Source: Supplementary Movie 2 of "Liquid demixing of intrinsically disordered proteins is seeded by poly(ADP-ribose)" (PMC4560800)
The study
The authors work with human U-2-OS osteosarcoma cells and purified proteins. They study the intrinsically disordered RNA-binding proteins FUS, EWS and TAF15, how their different domains behave in cells, and how the full-length proteins respond to DNA damage.

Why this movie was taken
It is part of the description of one isolated domain. The cells express GFP-FUS 1–211, the amino-terminal, SYQG-rich, prion-like part of FUS fused to GFP, without the carboxyl-terminal RGG repeats. The construct was expressed for about 24 h before imaging, and no laser damage is described for this experiment. Green is the GFP-tagged fragment; brighter green means more of it. There is a single panel, with no other marker and no printed clock or scale bar. Live time-lapse fluorescence imaging, one frame every 2 min for 1 h (31 frames). The pixel size is not given.

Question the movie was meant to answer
How is the GFP-FUS fragment distributed in the living cell, and does that distribution change over one hour, and if so how?

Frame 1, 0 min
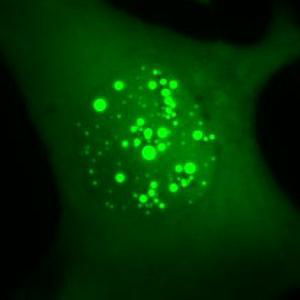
The cell is a U-2-OS cell making only the amino-terminal, SYQG-rich part of FUS, fused to GFP. In full-length FUS, this disordered domain supplies weak, multivalent contacts, largely through its many tyrosines, while RNA-binding domains, RGG repeats and a carboxyl-terminal nuclear import signal direct the protein to RNA and the nucleus. The fragment lacks those parts, so the experiment asks what the prion-like domain does by itself over an hour, without laser damage.

After about 24 h of expression, the fragment has already separated into two pools. A dilute pool fills the cytoplasm and extends through the cell body, and a concentrated pool forms dozens of compartments confined to one rounded central region. That region is almost certainly the nucleus, although no marker confirms it; a fusion this small can probably enter by slow diffusion through nuclear pores.

The larger compartments are nearly circular, as expected if surface tension shapes a liquid condensate, and they coexist with many tiny foci. Several touch in chains, and one near the centre is pear-shaped, perhaps two bodies joining. Roundness alone does not prove fluidity: contacts that relax into single spheres would support liquid behaviour, whereas lasting clusters would suggest gel-like or solid assemblies.

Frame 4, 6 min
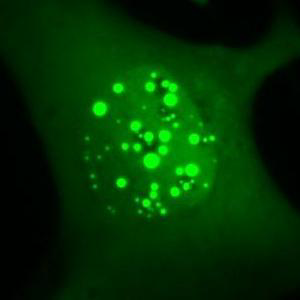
The condensates are coalescing, and their fused products become round, which is strong evidence that many of them are liquid-like. The chain near the upper nuclear edge joins stepwise: it is a two-lobed body at 4 min and a single, larger sphere by 6 min. Left of the nuclear centre, two neighbours come into contact by 2 min, still show a notch at 4 min, and are one sphere at 6 min. Surface tension probably drives the rounding. The last step fits within one 2-min interval, so its true speed, and hence the material's viscosity, cannot be read here; the notch seen at 2 and 4 min points to a delay in joining or a viscous material. Other pairs, such as the stacked two near the lower edge, stay distinct, perhaps because they lie at different depths or their surfaces resist merging.

Meanwhile many of the tiniest foci vanish, and even large condensates that touch nothing widen by about 10%. They must be gaining fragment without visible mergers, from dissolving small foci (Ostwald ripening), unseen tiny fusions or the dilute pool, although a focus shift could hide some foci. The dilute pool persists, with the nuclear outline now clearer, supporting the nuclear assignment.

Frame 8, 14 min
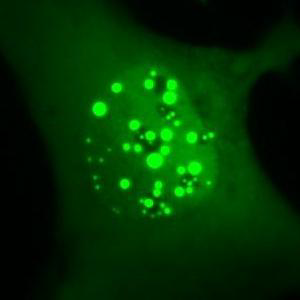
Coarsening has slowed to occasional mergers, and the condensates seem held back more by limited encounters than by an inability to fuse. Near the upper nuclear edge, two small condensates draw together by 8 min, are still two-lobed at 10 min and form one round body by 12 min. That body then sits against its larger neighbour without merging, as do the largest condensate and its companion. These contacts may be at different depths, or interfaces may delay fusion.

Most condensates keep their relative positions while the whole array turns slightly, suggesting that the nucleus is rotating. In other nuclei, chromatin confines condensates, and it may do so here.

Near the lower right nuclear edge, one body elongates at 10 min and appears as two by 14 min. More likely, two overlapping bodies moved apart than one droplet divided. Several of the faintest foci also disappear, consistent with dissolution into the dilute pool, though focus drift remains possible.

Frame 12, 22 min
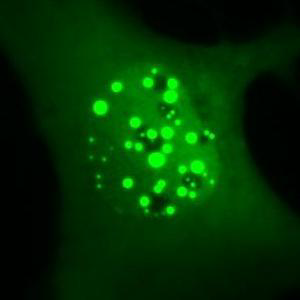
Coalescence continues, and its speed varies widely between contacts. Near the lower nuclear edge, a condensate absorbs a small neighbour: the joint body is oval at 16 min and round by 18 min. Another focus there disappears beside its larger neighbour by 22 min, probably by fusion, though the join itself is not caught. As the foci at that edge leave or merge, a dark patch of nucleoplasm holding little dilute fragment is exposed between the survivors. By contrast, the stacked pair that earlier seemed to resist merging draws together by 16 min, yet is still two-lobed and tilted at 22 min. This could be slow fusion of a more viscous or gel-like pair, or simple overlap in depth. At the right nuclear edge, two foci move closer and turn about each other without merging.

Small foci also cluster in or beside other dark patches. These are possibly nucleoli, which may hinder the foci's movement, but no marker tests this. The cytoplasmic pool barely changes, while large condensates that touch nothing widen by a few per cent, so slow uptake from their surroundings probably continues alongside the local mergers.

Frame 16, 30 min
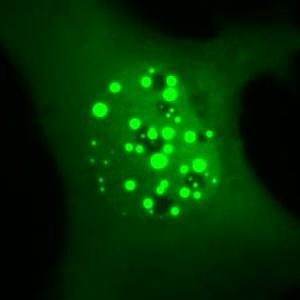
Two foci at the right nuclear edge, which had been turning about each other, have coalesced. They are still distinct but touching at 24 min and form one larger, round body by 26 min. The delay came mostly before joining, so encounter or surface contact was probably the slow step. Rapid rounding also fits a small liquid droplet, because relaxation time rises with size.

The tilted stacked pair shows no such progress: its waist is clearer at 30 min than at 26 min, which weakens the slow-fusion reading and favours two bodies at different depths or a stalled interface. Near the lower right edge, two neighbours drift slightly apart. In the nuclear centre, one condensate gains a bump from 26 min; a second body may be sliding out from above or below it, or beginning to fuse.

The array continues to turn together as the cell margins draw in, so nuclear movement probably carries the condensates while their surroundings limit independent travel. Both the dilute pool and the largest condensates remain nearly unchanged.

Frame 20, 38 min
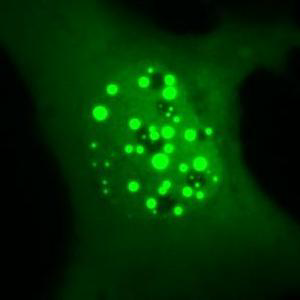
The condensates have nearly stopped merging: no fusion is completed in these 8 minutes. Faint foci near the left nuclear edge do not shrink, and two of them brighten, which is opposite to what they would do if they were feeding the large bodies by Ostwald ripening. Growth from the dilute pool, perhaps supplied by continuing synthesis, is a likely reason, though a small change in depth could also brighten them.

The main change is in the nuclear centre, where the condensate with a bump resolves into a smaller and a larger body. The waist deepens from 34 min, and by 38 min the two are distinct. This argues against the fusion suggested earlier and favours two bodies that overlapped in depth and are sliding apart, since surface tension would oppose one droplet splitting. The tilted pair remains two-lobed, again consistent with overlap or a stalled interface.

The whole array keeps turning counterclockwise, and the dark patches move with it, which strengthens the case for nuclear rotation. Neighbours keep almost the same spacing, so the surrounding nucleoplasm, probably chromatin, likely limits new encounters while the condensates themselves may remain liquid.

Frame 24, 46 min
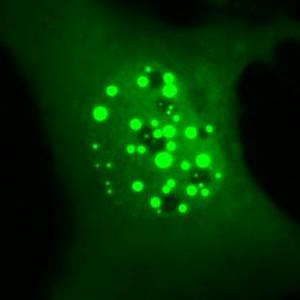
One condensate in the nuclear centre changes partners, so local movement can still create new contacts even though the array as a whole is held in place. The larger member of the pair that had been sliding apart is clear of its small companion by 42 min. It then closes on the big condensate on its other side and is touching it by 46 min, with a notch still between them. The clean separation supports two bodies that overlapped in depth. The new contact may be early coalescence or another overlap, and only rounding into one body would settle it.

No fusion between resolved condensates is completed. The tilted pair stays two-lobed, now for about 30 minutes since it drew together, and the pair at the upper nuclear edge still touches without merging. Stalled interfaces or depth differences remain possible for both. Most other condensates keep their size and spacing as the array continues turning counterclockwise. Exchange through the dilute pool has mixed results: a faint focus beside the large condensate near the lower right nuclear edge fades and is gone by 46 min, probably dissolved or absorbed, whereas the foci at the left nuclear edge stay as bright or brighter. Small bodies are therefore not shrinking as a class.

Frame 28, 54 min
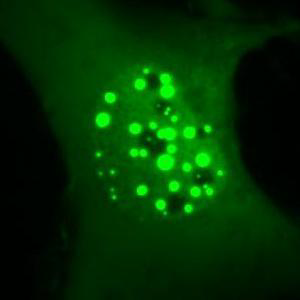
The tilted pair finally coalesces, which shows that even condensates that look stalled for about 30 minutes can still be liquid. Its two lobes are distinct at 46 min, form one slightly oval body by 48 min and are nearly round by 50 min, with a size roughly expected from pooling their contents. This corrects the earlier preference for a lasting depth overlap or stalled interface: the bodies did fuse. The long delay came before joining, either because they were still apart in depth or because a thin layer, perhaps chromatin, separated them; in simulations of nucleoli, the chromatin network creates a barrier to coalescence [PMC8613291].

In the nuclear centre, the newly touching pair overlaps more deeply but remains two-lobed at 54 min. It may be fusing slowly or sliding over one another; saturated signal obscures the junction. The two small condensates to its lower left draw closer without merging, and the upper pair remains unfused.

Rotation continues at a slightly faster pace, and the dilute pool persists. Rare local mergers make the largest visible changes, but large condensates that touch nothing are still widening slightly and some left-edge foci are brightening, so slow uptake probably continues too.

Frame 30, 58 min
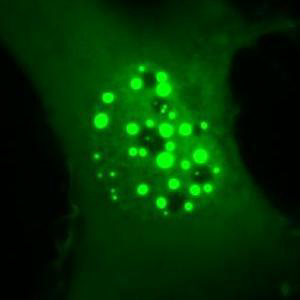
The pair in the nuclear centre completes its coalescence, so the contact first seen at 46 min was a real meeting of two liquid-like condensates, not just one sliding over the other. The two lobes at 54 min become a single, slightly oval body by 56 min and are nearly round by 58 min. The product is larger than either parent, as expected if their contents pooled; one body hidden behind the other would not enlarge it. As with the tilted pair, contact lasted many minutes but rounding took only a few, so the slow step is probably breaking through whatever separates the surfaces.

Near the lower right nuclear edge, a tiny focus sits against a small condensate at 56 min and is gone by 58 min, probably absorbed, although dissolution or loss of focus is possible.

The upper pair and the two small condensates left of centre remain unfused. Late in the hour, the prion-like domain's condensates are still able to flow, while their rare encounters and delayed joining keep coarsening slow.

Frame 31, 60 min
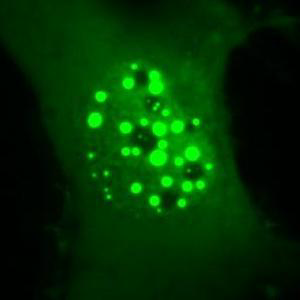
The condensate population is almost unchanged over the last two minutes, except that the upper pair, in contact for most of the hour, may be starting to join. Its two bodies sit slightly closer and the neck between them looks wider, but they are still two-lobed, so greater overlap in depth remains possible. Without later frames, this cannot be counted as a fusion.

The recently fused central condensate stays single and round, supporting completed coalescence. The largest condensate still touches its small companion without merging, and the two small bodies left of centre remain separate. The big condensate near the left nuclear edge is still slightly oval, as it has been since about 50 min, although no partner is visible; its surroundings may squeeze it, or a second body may lie partly hidden. The array shifts with the cell margins, so the cell or stage has moved rather than each condensate separately.

Over the hour, the prion-like fragment stays partitioned between a dilute pool and nuclear condensates that are liquid enough to fuse and round up. Mergers are early and then sporadic, probably limited by nuclear confinement and slow joining. Meanwhile large condensates that met no resolved partner widened by roughly a quarter, and three of the five left-edge foci at least doubled in brightness, so the condensed pool also grew without visible contact.

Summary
The isolated prion-like domain of FUS behaves as a phase-separating protein: without its RNA-binding and RGG regions, it divides between a dilute pool in cytoplasm and nucleoplasm and dozens of round condensates in what is almost certainly the nucleus. Weak, multivalent contacts, known from other work to depend largely on tyrosines [PMC7947763], probably hold the condensates together.

Coarsening was fastest early. Chains and touching pairs fused and rounded by 6 min, while many tiny foci vanished, probably by fusion or dissolution, though a focus shift may contribute. Mergers then became sporadic: at the upper nuclear edge by 12 min, the lower edge by 18 min and the right edge by 26 min. None between resolved condensates was completed from 30 to 46 min. A pair that had long looked stalled fused at 48–50 min, and a central pair at 56–58 min, so condensates still flowed late in the hour. Alongside these mergers, large condensates that met no resolved partner slowly widened, by about 10% in the first 6 min and a quarter by the end. The array turned counterclockwise by about 17 degrees with little change in spacing, suggesting that nuclear surroundings, probably chromatin, limited encounters.

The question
The movie answers the distribution question clearly for this cell. The fragment is diffuse throughout the cell and concentrated in round nuclear condensates (0 min), and this partition persists at 60 min. Within the nucleus, the distribution shifts toward fewer, larger bodies: their resolved number roughly halves, with about half of that loss by 6 min. Early coalescence (0–6 min), later isolated fusions (24–26, 46–50 and 54–58 min), loss of small foci and slow growth without visible contact all contribute. By comparison, full-length GFP-FUS in the study's laser-damage movie is mostly diffuse in undamaged nucleoplasm, with only a few small foci, although expression levels may differ.

It answers how this happens only in part. Fusion and rounding support liquid-like behaviour, but do not measure molecular exchange or exclude gel-like bodies. Bright signal is saturated, depth is unresolved, no nuclear marker is present, and one overexpressing cell cannot show what is typical.

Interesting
First, contact often long precedes fusion, yet rounding then takes no more than a few minutes (tilted pair, 16–50 min). A chromatin layer or surface barrier may delay joining; simulations of nucleoli find such a barrier from the chromatin network [PMC8613291]. I am moderately confident of the delay, less of its cause, because depth is unresolved. Fast three-dimensional imaging with labelled chromatin, before and after chromatin loosening, would test this.

Second, large condensates grow without visible partners, and three of the five left-edge foci at least double in brightness (0–60 min), while other small foci disappear. Simple Ostwald ripening would shrink the small ones, so continuing synthesis or import may feed the condensed pool. I am fairly confident of the gain in signal, less that depth plays no part. Blocking translation while imaging in three dimensions would test it.

Third, dark patches hold little dilute fragment, and a few small foci remain within them while others merge at their edges or vanish (14–60 min). These could be nucleoli or other dense compartments that exclude the fragment; the identity is a guess. Fibrillarin or nucleophosmin labelling would test it.

Fourth, resolved condensates appear only in the nucleus although fragment fills the cytoplasm. Nuclear RNA, chromatin, modification state or a higher local concentration could favour assembly. I am confident of the pattern in this cell, not its cause. Calibrated concentrations in both compartments, and fragments carrying nuclear import or export signals, would separate these explanations.

